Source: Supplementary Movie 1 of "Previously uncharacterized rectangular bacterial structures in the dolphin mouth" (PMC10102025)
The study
The authors examine unidentified microscopic structures, which look rectangular in flat view, in swab samples from the mouths of bottlenose dolphins (Tursiops truncatus). They use light and electron microscopy and DNA sequencing to ask what the structures are and how they are built. They call the type studied here RBS-A.

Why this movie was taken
Solely to show the morphology of RBS-A. An RBS-A partly stuck to a Petri dish is filmed while suction is applied and released through a glass micropipette. No RBS-As were collected for sequencing during this recording. It is a single transmitted-light view with no fluorescent marker; the paper's micromanipulation set-up was an inverted microscope with a 40X objective and Hoffman modulation optics, and pipettes of 13–15 µm inner diameter. The swab material also contains dolphin oral epithelial cells, other microbes and debris; nothing in the frames is labelled. Scale bar 10 µm. Frame interval and total time are not stated.

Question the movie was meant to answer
What three-dimensional shape does an RBS-A have, when it can be seen from more than one side?

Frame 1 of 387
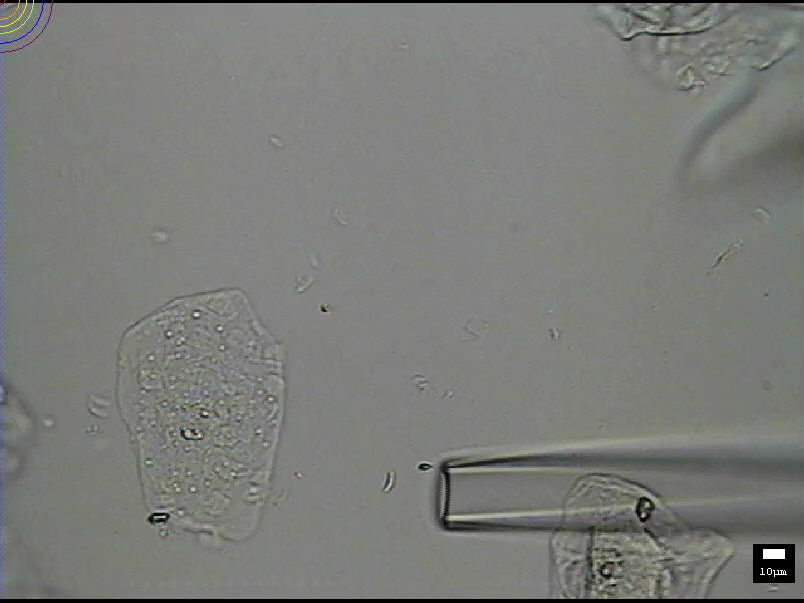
The sample is a dispersed piece of the dolphin mouth: shed epithelial cells and the microbes and debris swabbed off with them. The large, thin polygonal cell, dotted with granules or attached microbes, fits one of the flattened squamous cells that an oral lining sheds; another lies folded beside the pipette. In other mammals, such shedding surfaces host multicellular bacteria such as *Simonsiella*, whose cells stay joined side by side and carry fimbriae on the face toward the epithelium (PMC9395523). Whether RBS-As are built in a comparable way cannot be told here.

The likeliest RBS-A is the small, sharply outlined, slightly curved body, about 12 µm long, just in front of the pipette mouth, because suction will act most strongly there. It shows a narrow profile, which could be a rod, a bent filament or a plate standing on edge. Other small bodies, including a banded, roughly rectangular one beside the large epithelial cell, could also be RBS-As, but nothing is labelled.

A face-on rectangle could belong to a thin sheet, a thick block or a cylinder. Suction should tilt a partly attached structure around its anchor and expose another side. Nothing is held in the pipette mouth, and a single frame cannot reveal flow or motility.

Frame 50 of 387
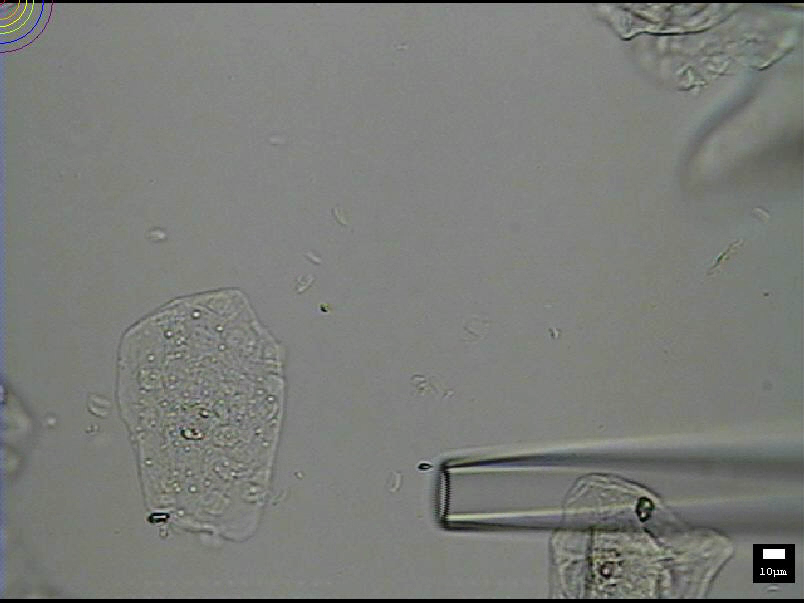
The candidate RBS-A swings from one side of its attachment to the other. It starts as a dark, narrow, curved profile, then within about two frames leans away from the pipette and turns paler, and is broadest and faintest around frame 30. Just before the end it comes back through the sharp, narrow profile and tips to the mouth side within about three frames, ending as a pale, broader shape. One margin hardly moves while the opposite one shifts by several micrometres, so the body is probably held along one edge.

Broad on one side, narrow when upright and broad again on the other is what a thin, hinged plate would show. A rod standing on one end would shorten toward a spot when upright, but this body keeps its full length of about 12 µm. A change in height could dim it, so one swing does not settle the shape.

Flow through the pipette is the probable driver, although the more distant loose bodies shift by only about a micrometre and mostly change attitude, too little to reveal a flow direction. The epithelial cells stay put, probably because they adhere broadly to the dish, and nothing has entered the pipette.

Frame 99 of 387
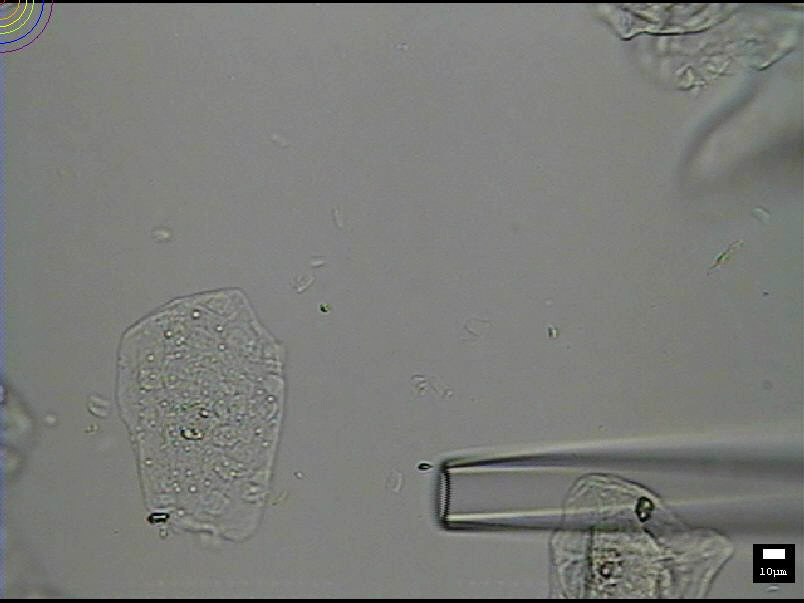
The candidate RBS-A tips back and forth on the mouth side of its attachment without crossing it. It begins leaning toward the pipette as a pale crescent, rises slowly to a sharp, narrow profile by about frame 71 and stays close to upright for some 20 frames. Between frames 96 and 97 it tips abruptly toward the mouth again and ends faint and broad. The slow rise suggests a weakening pull that lets the body stand, and the sudden tip suggests a stronger one, although the pressure in the pipette is not shown.

Loose bodies near the large epithelial cell mostly rotate in place, but the one nearest the pipette also slips about 2.5 µm toward it, and another about 1.5 µm. This is slight and uneven, so thermal motion is not excluded, but it fits a weak inward flow, and none travels in a way that suggests swimming.

The broad epithelial cells remain fixed, and the candidate's held margin stays in the same place. Its narrow and broader views keep the same length of about 12 µm, as expected of one flattened body seen at different tilts, while a wider turn would be needed to see the whole face.

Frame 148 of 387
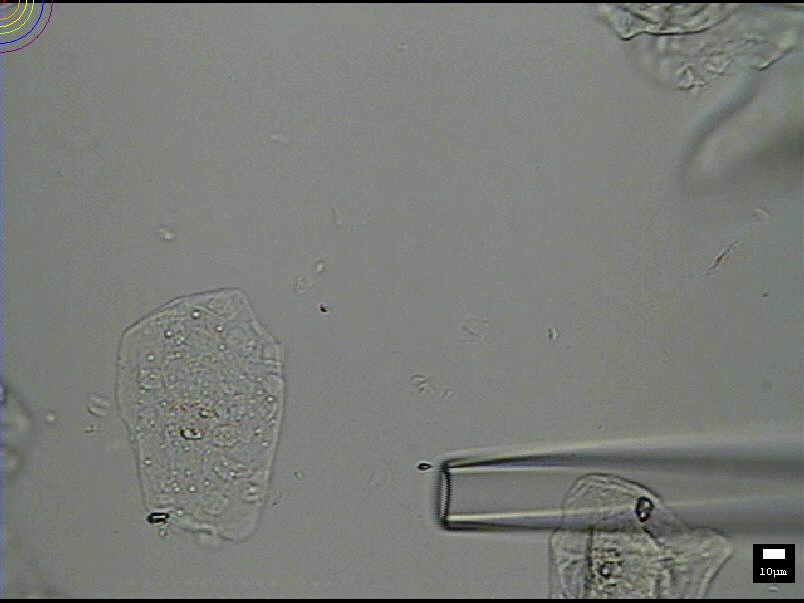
The candidate RBS-A swings right over its attachment. It leans toward the pipette, faint and broad, until about frame 122, rises over a few frames to a sharp, curved, high-contrast profile, stands so until about frame 140, and then drops away from the mouth within about three frames. It ends as a very faint, broad patch reaching about 9 µm beyond the attachment on the far side.

The loose body nearest the pipette tells when the flow changed. It drifts about 4 µm toward the mouth while the candidate leans that way, halts at about frame 133 as the candidate stands up, and is already moving back when the candidate falls. A second one, farther off, also pauses and turns back. The drop therefore probably reflects eased suction followed by outward flow; elastic recoil or gravity could have helped.

The dark grain at the pipette rim and the epithelial cells keep their contrast, so a focus change is unlikely. A body that is broad, then narrow at full length, then broad again is better explained by a flattened form than a cylinder, although a tilting rod that leaves focus could also fade. The face is too faint to confirm a rectangle.

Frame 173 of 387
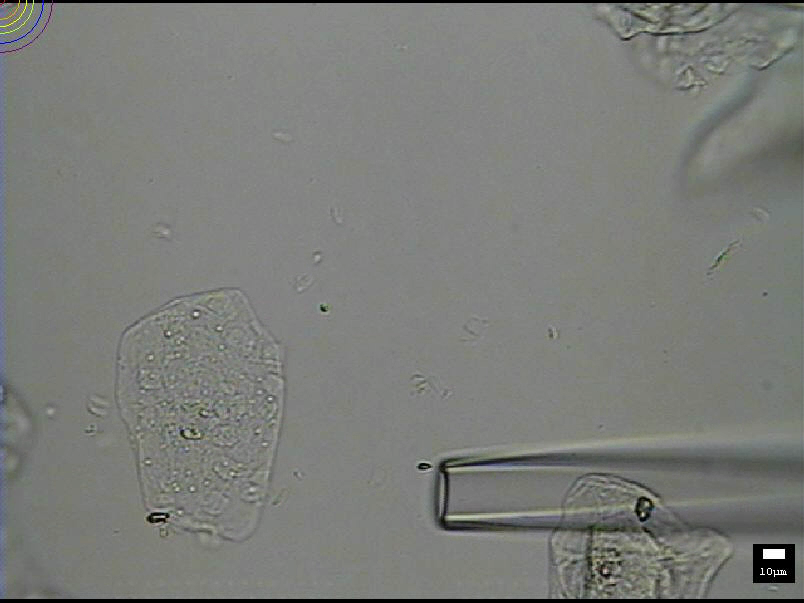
The candidate RBS-A lies on the far side of its attachment as a very faint, broad patch, and its outer edge does not move measurably. It is probably kept down by fluid still easing out of the pipette: the loose bodies around the large epithelial cell drift away from the mouth together, the one nearest the pipette by about 5 µm and others by 2–4 µm. Their shared direction is not expected of passive wobble, and the larger step of the nearer body fits a source at the pipette. Adhesion to the dish or gravity could also hold the candidate down.

The pipette tip shifts by only about half a micrometre and the epithelial cells stay fixed, so neither a moving pipette nor drift of the whole field explains the movement of the loose bodies. There is no sign of renewed suction.

A flattened form is still favoured, because the body now covers a broad area after standing as a narrow line. Its outline is too faint to separate a rectangle from a rounded shape.

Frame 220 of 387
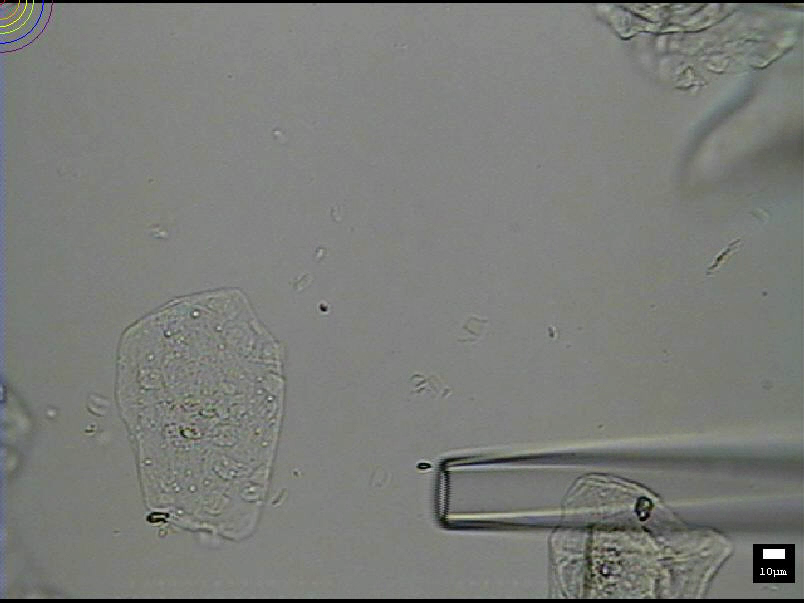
The candidate RBS-A stays lying on the far side of its attachment but begins to lift very slightly. Its outer edge draws in by about 1 µm and its outline becomes a little clearer by the end, as expected of a thin plate whose free margin rises from the dish. The held margin does not move. The change is slow and even, unlike the abrupt swings before it.

The outward drift of the loose bodies dies away: the one nearest the pipette recedes about another micrometre until roughly frame 190 and then stays in place, turning as it does so. The candidate thus starts to lift as the outward flow fades, which makes that flow a likely part of what pressed it down. A slow elastic recovery at the attachment could produce the same creep.

The pipette rim blurs at some moments, suggesting slight vibration of the tip, yet the candidate does not shake with it. The epithelial cells remain attached. The outline is broad with a curved lower margin, still too weak to call rectangular.

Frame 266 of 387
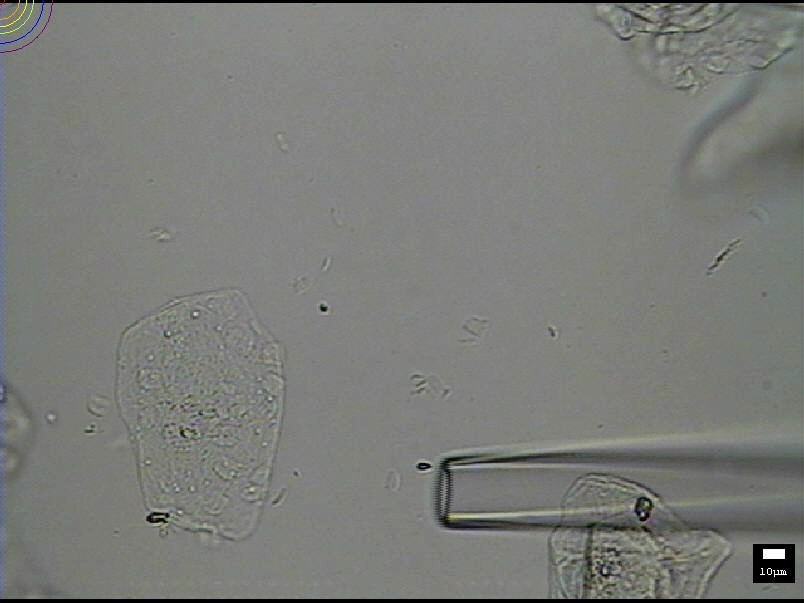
The candidate RBS-A flips over its attachment to the pipette side. Its outer edge first creeps inward by about another micrometre, and then, in about two frames around frame 246, the whole body crosses from the far side to the mouth side. It stays there as an arched outline, at first broad and then slightly narrower and clearer, still tilted and not flat on the dish. Adhesion or gravity had therefore not fixed it in the lying position. No sharp edge-on view is caught, probably because the swing is too fast.

Suction probably drove it. From about frame 232, before the flip, the loose bodies start to drift toward the pipette. The nearest one travels about 5–6 µm, and a blurred one beside the large epithelial cell, probably floating higher above the dish where fluid moves faster, travels a similar distance; two more distant ones move only about 1–3 µm. The epithelial cells hold still, so drift of the whole field cannot account for this.

The arch could be the curved margin of the plate or a bend along it; an oblique view cannot tell.

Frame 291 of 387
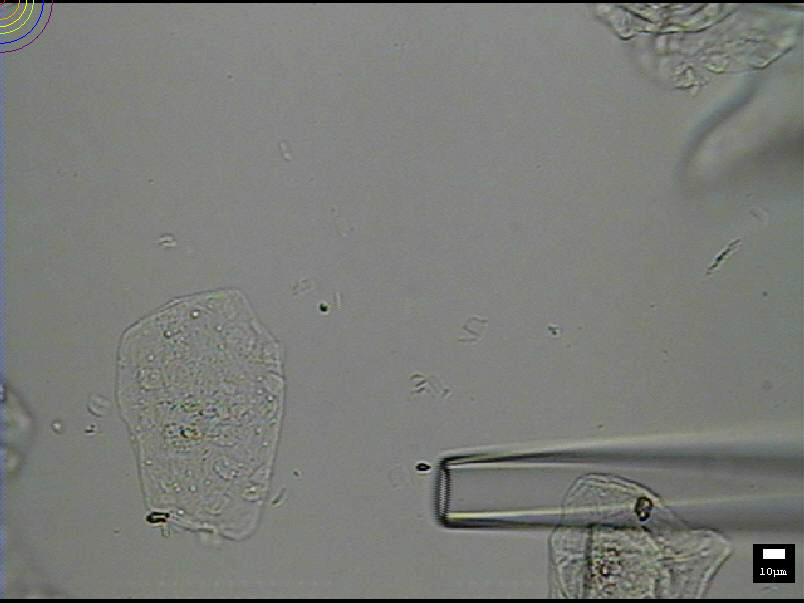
The candidate RBS-A is pulled down toward the pipette mouth. It holds its tilted, arched pose on the mouth side until about frame 278, then within about five frames its outer edge moves some 4 µm closer to the opening and the body becomes a broad, very faint patch. It is probably now almost flat on the mouth side, held by the same margin as before. The outline looks more four-sided in this pose, but it is too weak to be called rectangular.

The loose bodies start moving toward the pipette at the same moment, so a stronger pull of fluid very probably caused both. The nearest one speeds off and covers about 16 µm, against about 3–5 µm for three others that start some 170–180 µm from the mouth. Such a steep fall with distance is expected of flow converging on a small opening, so a general drift of the fluid is not needed. The epithelial cells and small clusters nearer the pipette do not move, so they are attached to the dish.

The candidate's attachment survives this stronger pull.

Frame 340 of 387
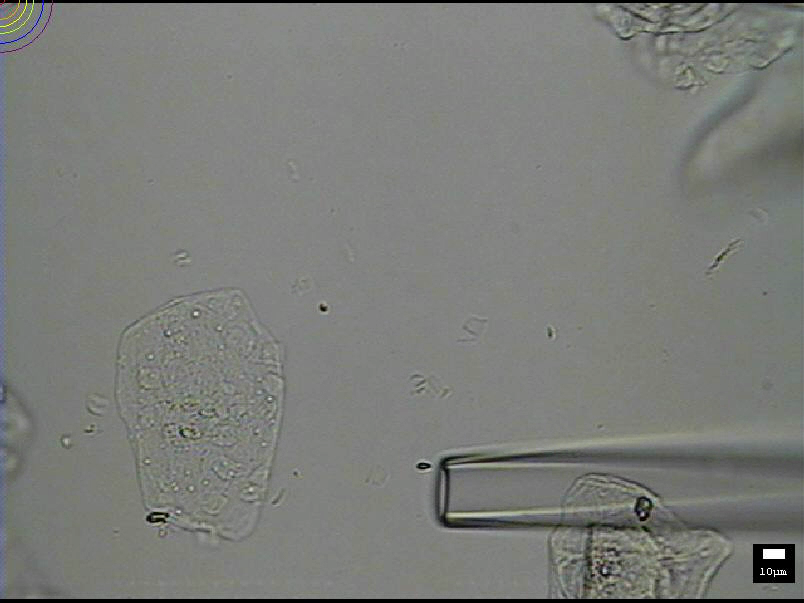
The candidate RBS-A stays attached while loose material is swept past it, then flips like a hinged plate away from the mouth. Until about frame 319 it lies broad and faint on the mouth side. The loose body nearest the pipette meanwhile accelerates toward the opening and is lost to view on the way by frame 305, and another, swept across from beside the large epithelial cell, streaks past the candidate toward the mouth. Both were probably sucked in.

Between frames 320 and 326 the candidate rises, stands as a narrow, dark line at frame 324, and falls to the far side, its centre moving about 10 µm. It covers about 10 µm on either side of a fixed margin but only a few micrometres when upright, while keeping most of its length. This broad-narrow-broad order supports two wide faces joined by a thin edge; a cylinder would not narrow so much midway.

The remaining loose bodies stop as the candidate flips and then creep back about 2 µm, so suction was probably released and some fluid pushed outward. Elastic recoil may help. The epithelial cells stay attached, and the final outline looks angular at one corner but not securely rectangular.

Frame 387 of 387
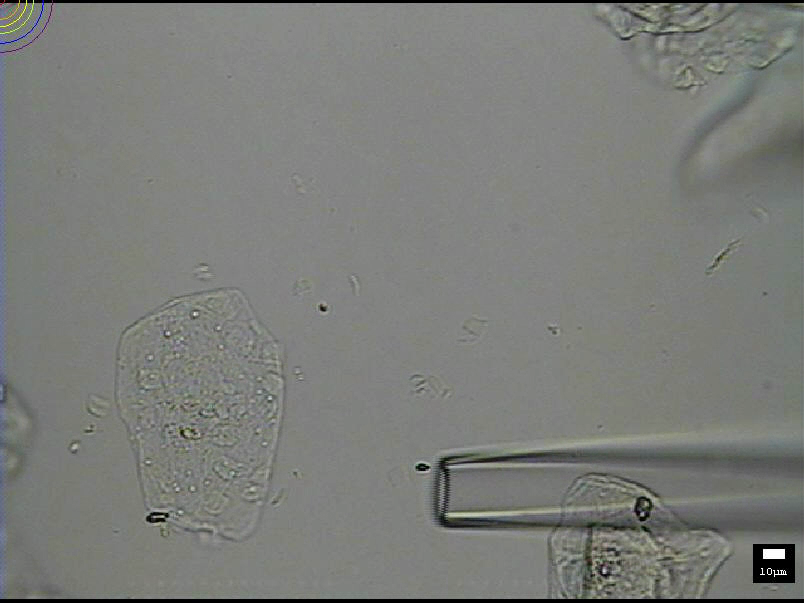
The candidate RBS-A swings across its attachment toward the pipette for the third time. It rests broad and faint on the far side until about frame 364, flips over in about three frames, and then lies as a very faint patch on the mouth side, its centre about 10 µm closer to the opening. The swing is too quick to show a clear narrow edge, so it adds little about thickness, but the same margin stays fixed.

The loose bodies around the large epithelial cell first drift a further 1–4 µm away from the pipette, pause, and then set off toward it as the candidate flips. The nearest travels about 14 µm, against about 5 µm for the most distant, as expected of fluid drawn into a small opening, and another crosses the large epithelial cell faster still. Renewed suction therefore explains both. A small attached body beyond the pipette's upper side also changes from elongated to compact during this pull. Epithelial cells and nearby small clusters stay put, probably because they adhere to the dish.

Overall, the repeated reversible swings favour a thin, flattened RBS-A anchored along one margin; its rectangular face and internal construction remain unresolved.

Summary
The system is shed dolphin oral material: flattened epithelial cells stuck broadly to the dish, loose small bodies, and a candidate RBS-A anchored in front of the pipette. I identified the candidate by its position and response, since nothing is labelled. The frame interval is unknown, so times are frame numbers. The candidate leaned away from the mouth from frame 5 and swung through edge-on to the mouth side at 45–49. It then alternated between a pale mouth-side lean (50–62, 97–122) and a near-upright edge (71–92, 127–140). It fell to the far side at 141–144, lay there until 245 while lifting slightly, and flipped to the mouth side at 246. It was drawn almost flat toward the mouth at 279–283, flipped back through its edge at 320–326, and returned to the mouth side at 365–367. Suction and release very probably drove the later swings: loose bodies drifted outward from about 142, inward from about 232, much faster from 280, stopped and reversed at the 320–326 flip, and moved inward again from 366. Two were swept toward the mouth at about 300–304 and were probably captured, yet the candidate held on. Outward flow, gravity or elastic recoil could each have helped to return it.

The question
Largely answered: the candidate RBS-A is a flattened body and not a cylinder. It looks like a thin plate about 12 µm long that reaches about 10 µm to either side of one fixed margin when tipped over, but is only a few micrometres wide when upright, halo included. The broad-narrow-broad sequence at 320–326 is the strongest evidence, and the swings at 45–50 and 122–145 repeat it; a rod or thick block should not narrow so much midway. Three things remain open: whether the face is rectangular, since its outline is faint, four-sided in some poses and rounded in others; the exact thickness, since contrast haloes widen the edge; and internal construction. The identification as RBS-A is also inferred.

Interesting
1. The candidate crosses its attachment repeatedly without peeling off, and one margin stays in place throughout. Its adhesive may be concentrated along that edge, or that part may simply have touched the dish by chance. I am confident of the hinge but unsure of its cause. Measuring detachment forces for many RBS-As and imaging the attached side by electron microscopy would test this.

2. The edge-on profile is curved in frame 1 and again during the upright pauses (71–92, 127–140), but looks nearly straight in the fast flip at 324. The plate may have a natural curve, be bent by flow or its attachment, or only look curved when slightly tilted. I have moderate confidence in the curve and little in its origin. Three-dimensional imaging of free RBS-As in still fluid would separate these.

3. Some small bodies stay put while loose ones are swept along: clusters between the pipette and the large epithelial cell, one with a four-sided outline, and a banded, roughly rectangular body on the far side of that cell. These could be RBS-As lying face-down and firmly attached, or merely other microbes or debris. Their stability is clear, but their identity is a guess. Staining for DNA and membranes, with graded suction, would test both identity and adhesion.

